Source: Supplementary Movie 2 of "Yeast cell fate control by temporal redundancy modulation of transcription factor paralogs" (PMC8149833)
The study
The authors film single budding yeast cells (Saccharomyces cerevisiae) under stress and follow Msn2 and Msn4, paralogous general stress regulators that can shuttle between cytoplasm and nucleus, to ask how their timing relates to target gene expression and survival.

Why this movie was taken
It illustrates the single-cell survival assay with one example cell under glucose limitation (0.05% glucose). Top row, the same cell in three channels: Msn2 (CFP fusion, shown cyan), Msn4 (YFP fusion, shown orange) and DRAQ7 (far-red dye in the medium that stains the nuclei of dying cells, shown red). The white dotted ellipse is presumably the cell outline; this is not stated. Below, a graph with traces in matching colours: Msn2/4 nuclear localization (left axis, a.u.) and DRAQ7 signal (right axis, a.u.) against time, 0 to 720 min. The usual frame interval is 2 min, which fits the 361 frames. No scale bar is visible in the frames seen.

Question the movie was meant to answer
How do Msn2 and Msn4 localization and the DRAQ7 signal behave over time in the same stressed cell?

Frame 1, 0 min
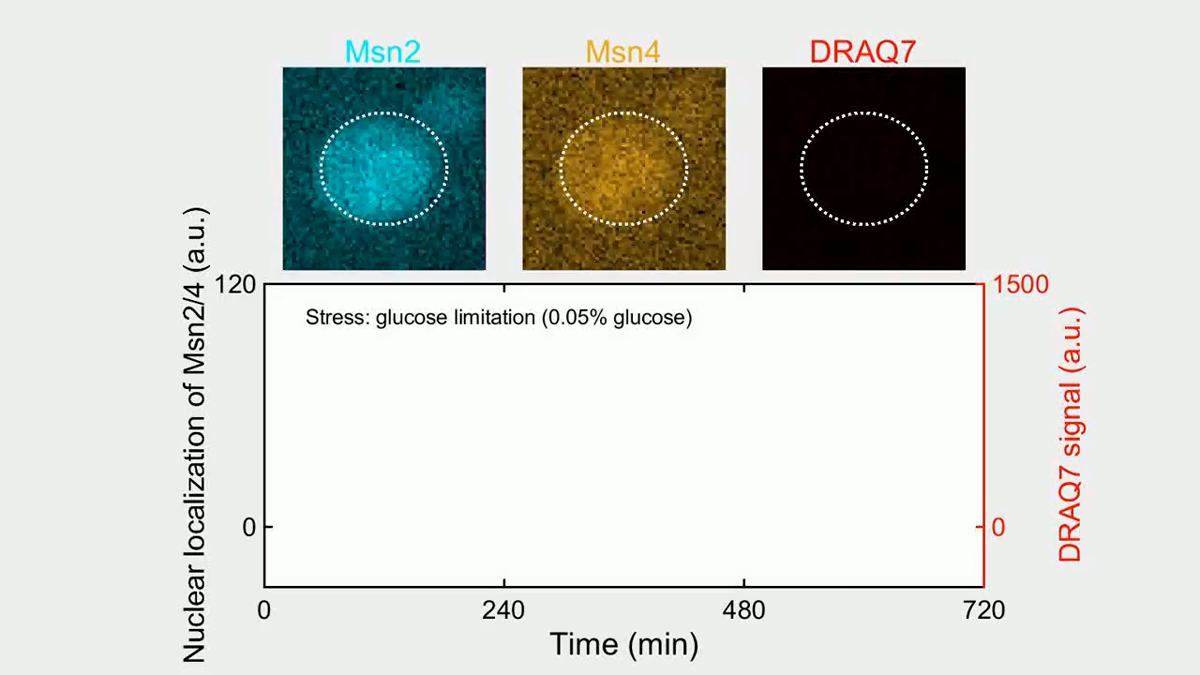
This budding yeast cell has Msn2 and Msn4 still spread through its body rather than gathered in the nucleus, the distribution expected while glucose signalling restrains them. Both are zinc-finger activators that bind stress response elements in the promoters of many protective genes. From other work, protein kinase A, active when glucose is plentiful, phosphorylates them and keeps them mostly cytoplasmic. When glucose falls, kinase activity drops, phosphatases remove those phosphates and the factors enter the nucleus within minutes, often returning to the cytoplasm and re-entering in pulses. Because the proteins already exist, relocation is faster than making new ones.

The experiment asks whether the two paralogues move together under 0.05% glucose, and how their timing relates to survival of the same cell. DRAQ7 reports death: an intact plasma membrane excludes it, and it binds DNA once that barrier fails.

Here, Msn2-CFP fills the cell without a compact nuclear spot, and Msn4-YFP does the same but stands out less from background, which alone does not prove lower abundance. DRAQ7 is absent, so the membrane is intact and the cell is presumably alive. The traces have not begun, and the frame does not show whether the cell has already sensed the low glucose.

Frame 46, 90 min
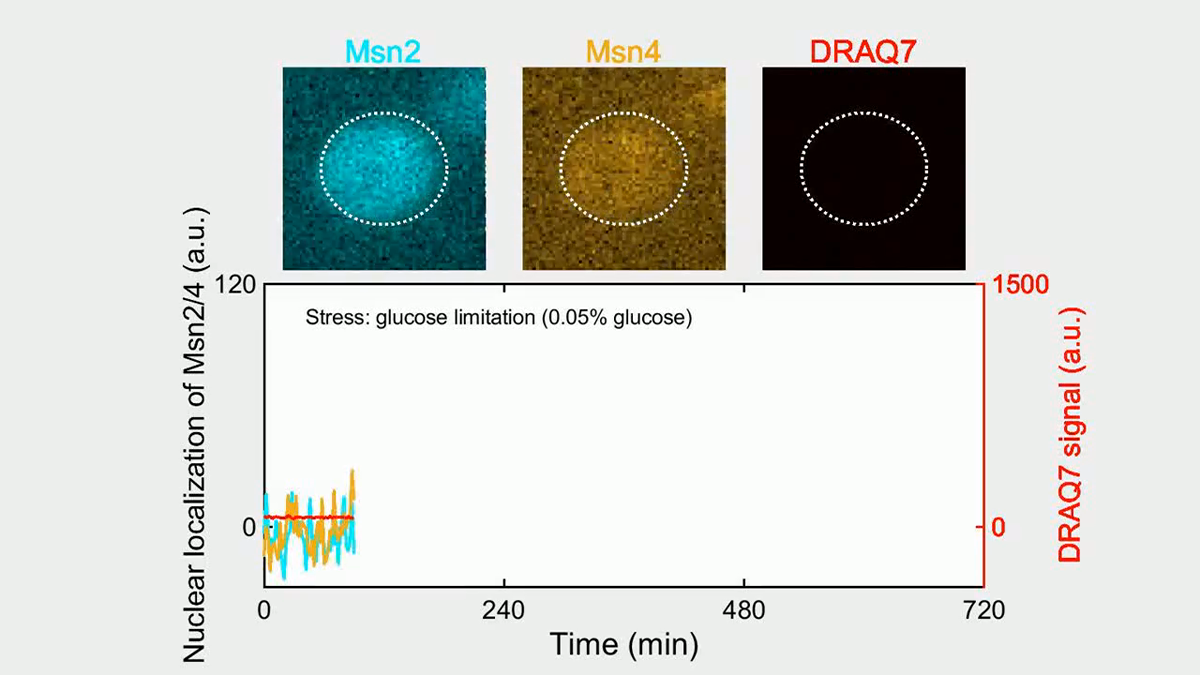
Over these 90 minutes the cell keeps most of its Msn2 and Msn4 out of the nucleus, with no sustained import of either. Both traces scatter around zero, mostly within about 25 units either way, and neither protein gathers into a compact nuclear spot. Msn4 touches its highest value so far, about 27, at 88 min and drops to about 14 by 90 min. That could be a brief import pulse, but it barely exceeds the earlier scatter and has no clear nuclear focus to match, so it is not yet evidence that the paralogues behave differently.

A sharp glucose drop normally sends these factors into the nucleus within minutes: in the authors' companion recording of another cell, a marked switch from 2% to 0.1% glucose drives both in strongly within about 15 minutes. Nothing like that happens here, and the graph names low glucose for the whole recording without marking a switch. The cell is therefore probably already in low glucose and past any first response, with protein kinase A still restraining both factors; a pre-switch baseline remains possible.

DRAQ7 stays flat just above zero, a background level, so the plasma membrane still excludes the dye.

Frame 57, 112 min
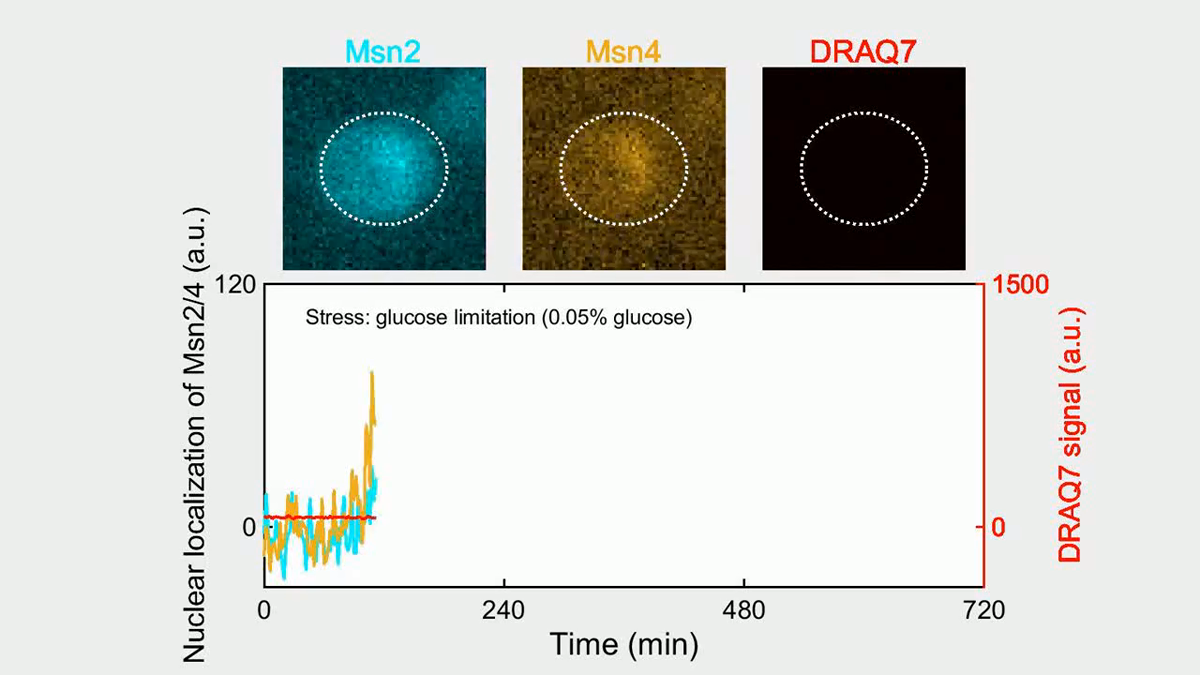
The cell now imports Msn4 into its nucleus, the first clear localization response in this movie. Msn4 gathers into a compact patch, presumably the nucleus, and its trace jumps from baseline at 100 min to about 49 at 102 min. It slips back to about 22 at 106 min, when the patch also fades, then reaches about 75 at 108 min and settles near 52 by 112 min. Msn2 follows more weakly: it touches about 29 and ends near 24, just above its earlier scatter, with a slight concentration in the same region while much of it remains cytoplasmic.

Such speed fits relocation of existing protein, probably as falling kinase A activity unmasks import signals, and the dip suggests that import and export compete within minutes. Msn4 may respond earlier or more completely than Msn2, although the different fluorophores and arbitrary units prevent a direct comparison of amounts. A spontaneous pulse in a cell already limited for glucose is the likelier trigger, because the response is smaller and more one-sided than the companion cell's response to a marked glucose drop.

DRAQ7 stays at background, so import begins while the plasma membrane is intact.

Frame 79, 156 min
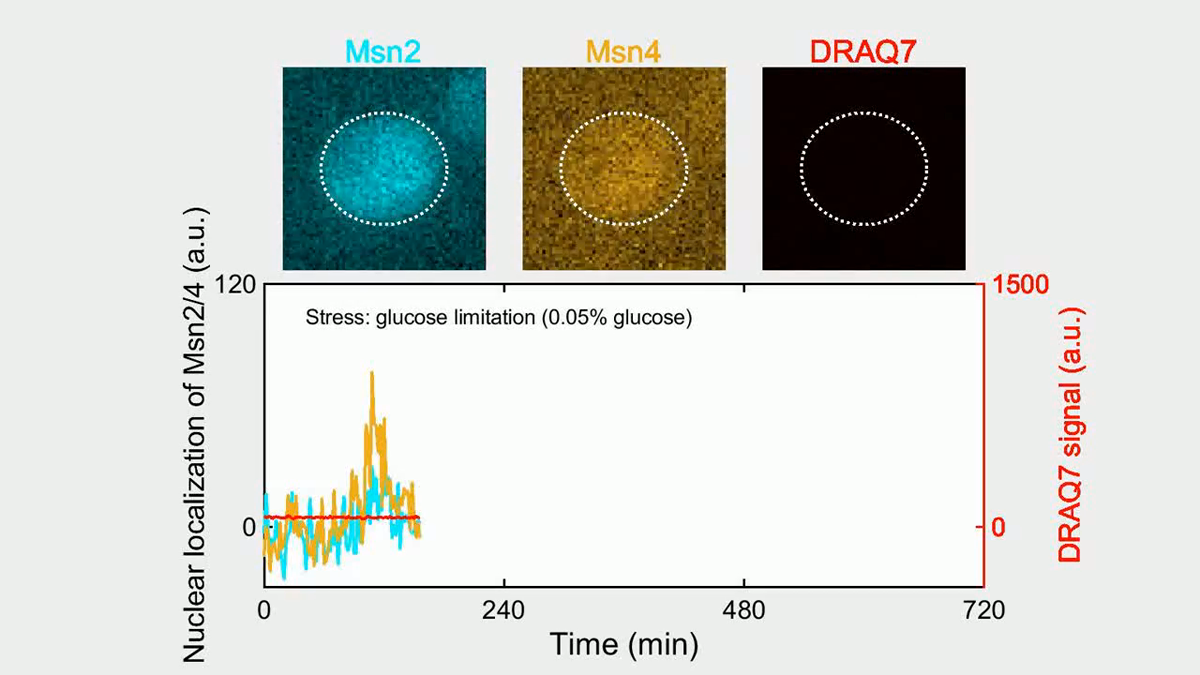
The cell ends its main import episode, and most Msn4 returns to the cytoplasm after about 20 minutes. Msn4 stays near 50 to 116 min, drops to about 11 at 118 min, rebounds to about 53 at 120 min and falls below 20 by 124 min, so the episode is a run of short entries rather than one steady stay. Export is not quite complete at first: from 128 to 150 min its trace averages about 12, against about zero before the episode, and a faint patch recurs near 140 and 148 min. By 156 min the protein is spread through the cell. Msn2's weaker rise, never much above 30, also fades.

The cell-wide Msn4 signal persists, which favours export over wholesale degradation. Rebounding kinase A activity probably rephosphorylates the factors; in other work, the exportin Msn5 carries Msn2 out. The repeated brief entries fit sporadic pulsing in sustained low glucose better than a single adaptation to a fresh drop, though the frames cannot settle this.

DRAQ7 stays at background: the membrane is still intact after the pulse.

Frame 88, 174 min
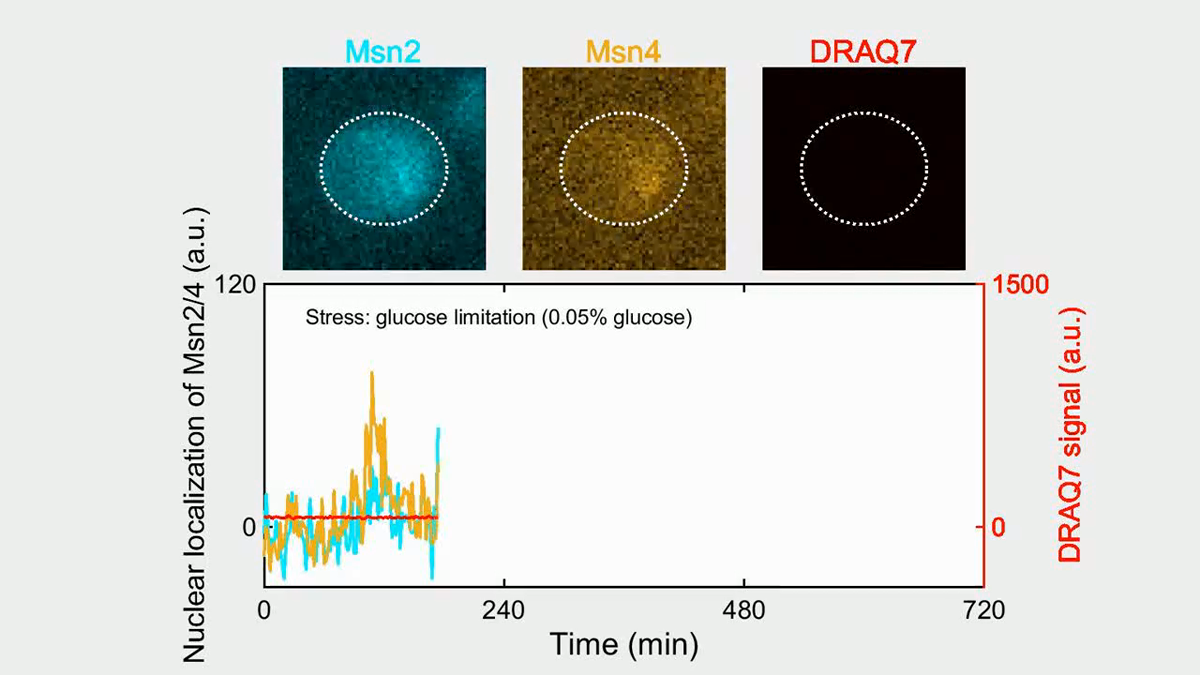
The cell starts importing both paralogues together, and this is Msn2's first strong response. Msn4 first flickers, touching about 25 at 158 min and 19 at 162 min with only faint density on the nuclear side, while Msn2 stays spread through the cell, its trace dipping to about −25 at 168 min and returning near zero. By 174 min Msn2 has jumped to about 48, well above its earlier ceiling near 30, as protein gathers on one side of the cell. Msn4 forms a compact patch in the matching place, presumably the same nucleus, and rises to about 30. The cytoplasm looks dimmer, but so does the background, so this dimming is not evidence of protein loss.

The abrupt, shared onset suggests a common signal, probably a fall in kinase A activity that unmasks both import signals. It need not be a glucose switch: the graph marks none, and the companion cell's response to a marked switch rises over about 15 minutes and lasts some 30. One high time point cannot yet separate a brief pulse from the start of a longer response.

DRAQ7 remains at background: the membrane is intact.

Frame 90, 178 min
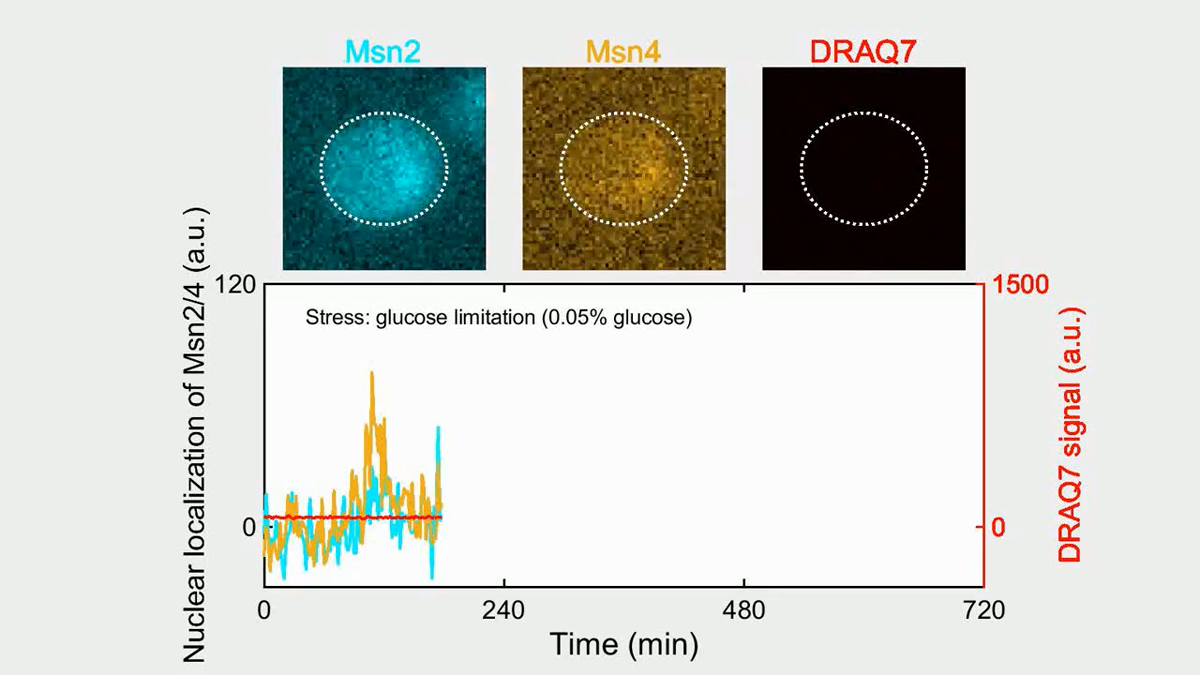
The cell does not sustain the joint import: within about 4 minutes both paralogues lose most of their nuclear enrichment. Msn2's trace peaks near 48 and drops to about 6 at 176 min and 12 at 178 min, and Msn4's falls from about 30 to near 10. Msn4's compact patch becomes diffuse at 176 min, but a fainter patch is back in the same place by 178 min, and Msn2 stays somewhat concentrated there too. So the nucleus probably keeps some of both proteins even though the traces are nearly at baseline.

A short dip in kinase A activity, quickly reversed so that the factors are rephosphorylated and exported, could produce a shared pulse like this. Its shortness also leaves room for a focus or illumination fluctuation affecting both channels, since the cell looked dimmer at the peak and its Msn2 signal has since recovered. It could also be the unsteady start of a longer response, which these few minutes cannot rule out.

DRAQ7 stays at background, so the membrane still excludes it.

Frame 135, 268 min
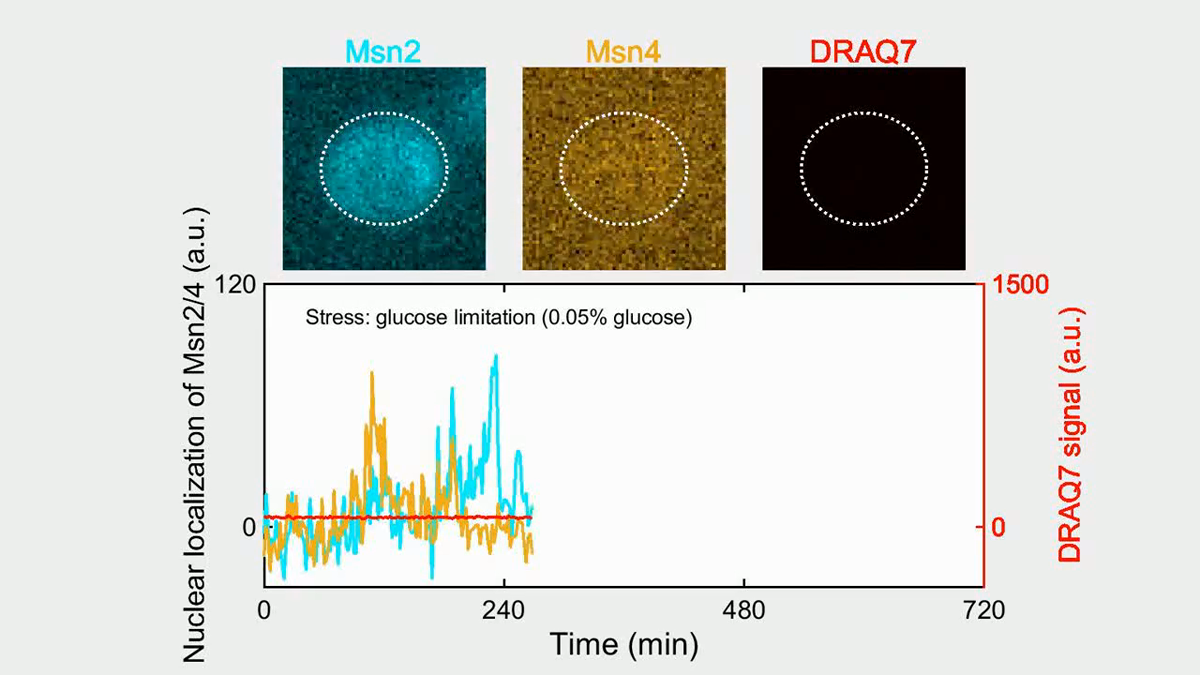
The cell now pulses mainly with Msn2: after one more shared pulse, Msn2 keeps re-entering the nucleus while Msn4's trace stays flat. Near 188 min Msn2 rises to about 68 and Msn4 to about 42. From about 198 min Msn4 stays around or below zero, but Msn2 remains mostly elevated, peaks near 85 at about 232 min, drops to about 13 by 236 min and pulses weakly to about 37 near 254 min.

The repeat supports the 174-min rise as real pulsing, and a fluctuation common to both channels would not explain Msn2's much larger later peaks. Paralogue-specific phosphorylation, import or export could separate the two. However, Msn4's whole-cell signal falls by about half over this interval while Msn2's hardly changes, and Msn4 still looks faintly denser at the nuclear site during the 220 to 234 and 252 to 256 min pulses. Weak joint import hidden by lower Msn4 abundance or bleaching is therefore a serious alternative. Light is another possible trigger: in other work blue light alone makes Msn2 pulse in and out through a peroxide signal that counteracts kinase A (PMC5376668).

DRAQ7 stays flat, so the membrane remains intact through these pulses.

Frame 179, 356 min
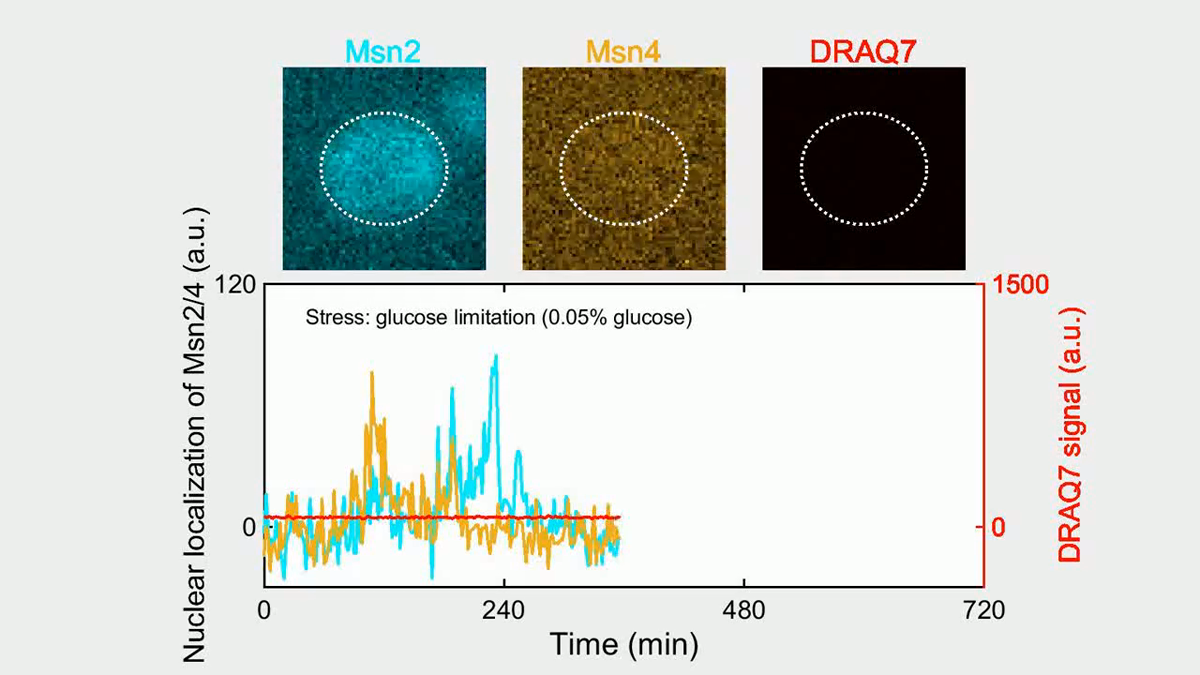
The cell's pulsing has stopped: for nearly 90 minutes it shows no clear import of either paralogue. After its weak pulse near 254 min, Msn2 scatters around zero, within about 20 units either way, as it did at the start. Msn2-CFP still fills the cell clearly above background. Its signal drops by about a quarter over this interval, and the neighbour's dims too, but a loss that small cannot by itself hide pulses as tall as the earlier ones; the cell is probably holding Msn2 phosphorylated and cytoplasmic again. Msn4 also stays near or slightly below zero, but its cell is now barely distinguishable from background, so weak Msn4 import could go unseen.

If low glucose triggered the earlier pulses, this quiet suggests adaptation, with kinase A activity partly restored, perhaps helped by high-affinity glucose transporters, which other work shows are induced in low glucose. A chance gap between pulses is also possible. Stress-gene products made earlier could outlast the pulses, but the movie does not measure them.

DRAQ7 stays at background, so the membrane remains intact and the quiet is not explained by the cell's death.

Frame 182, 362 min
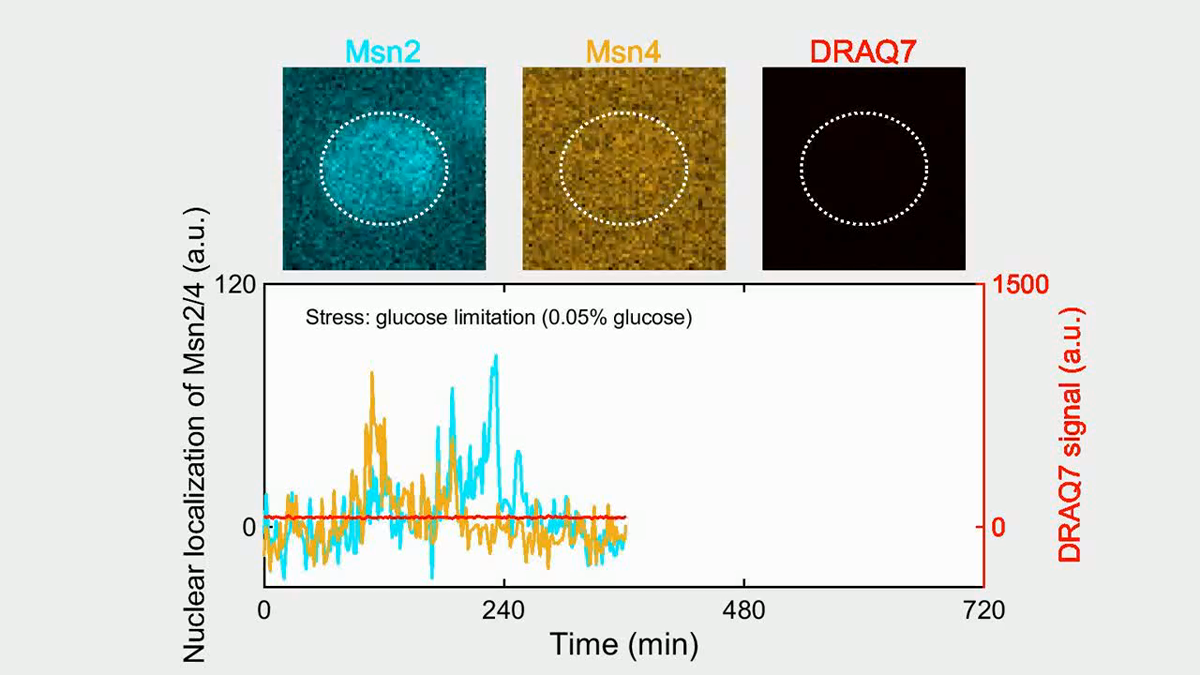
The cell stays in its quiet phase, with no new import of either paralogue over these 6 minutes. Msn2 still fills the cell, and although it looks slightly denser on one side, near where it gathered during earlier pulses, its trace remains around or just below zero. That unevenness is therefore not evidence of re-entry; if the nucleus lies there, it may reflect a small resident nuclear pool or simply the thicker part of the cell.

Msn4 forms no nuclear patch, and its trace also stays near zero. Its channel brightens inside and outside the cell alike, and flickers between frames, so this is background rather than new Msn4 protein. The result fits continued cytoplasmic retention, probably under kinase A activity, but so short an interval cannot tell adaptation from a gap between pulses. DRAQ7 is still excluded, so the membrane remains intact.

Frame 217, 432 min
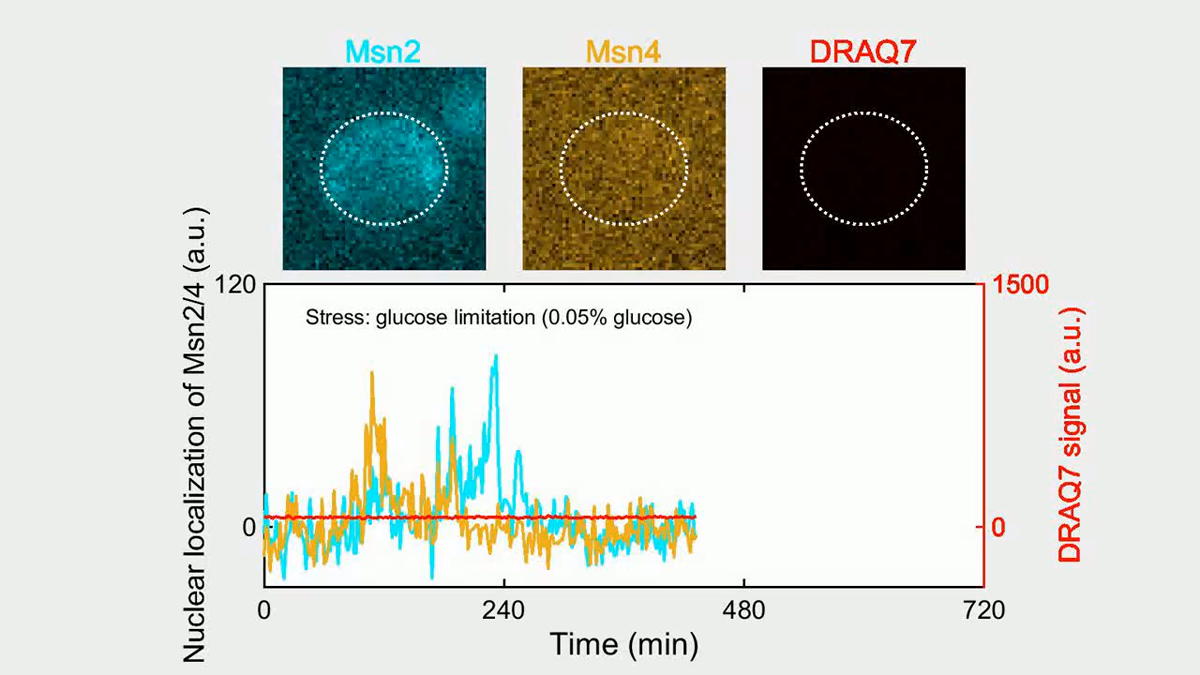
The cell extends its quiet phase for another 70 minutes, about 170 since Msn2's last pulse near 254 min, but its interior is being rearranged. Msn2's trace stays within roughly 20 units of zero, so there is no clear import. Yet from about 380 min the protein becomes steadily more one-sided: by 420 to 432 min its signal along the edge on the nuclear side is about twice that on the opposite side, and the centre has dimmed, leaving a broad crescent. An enlarging vacuole that excludes Msn2 and presses the cytoplasm to one side is a plausible guess; in acutely starved yeast the vacuole swells from about 25% to 40% of cell volume (PMC4811765).

This silence outlasts both the gap of about 50 minutes between the first two import episodes and the pulse-free opening, which favours a lasting change in signalling over a chance gap. Adaptation, with kinase A activity restored, remains one cause; a cell too short of energy to run import could also be silent. Msn2's whole-cell signal has also fallen to little more than half its level during the pulses, so small pulses would be harder to see.

Msn4's trace is equally flat, but its cell remains barely distinguishable from background, so its silence is less informative. DRAQ7 is still excluded: the membrane is intact nearly three hours after pulsing ended.

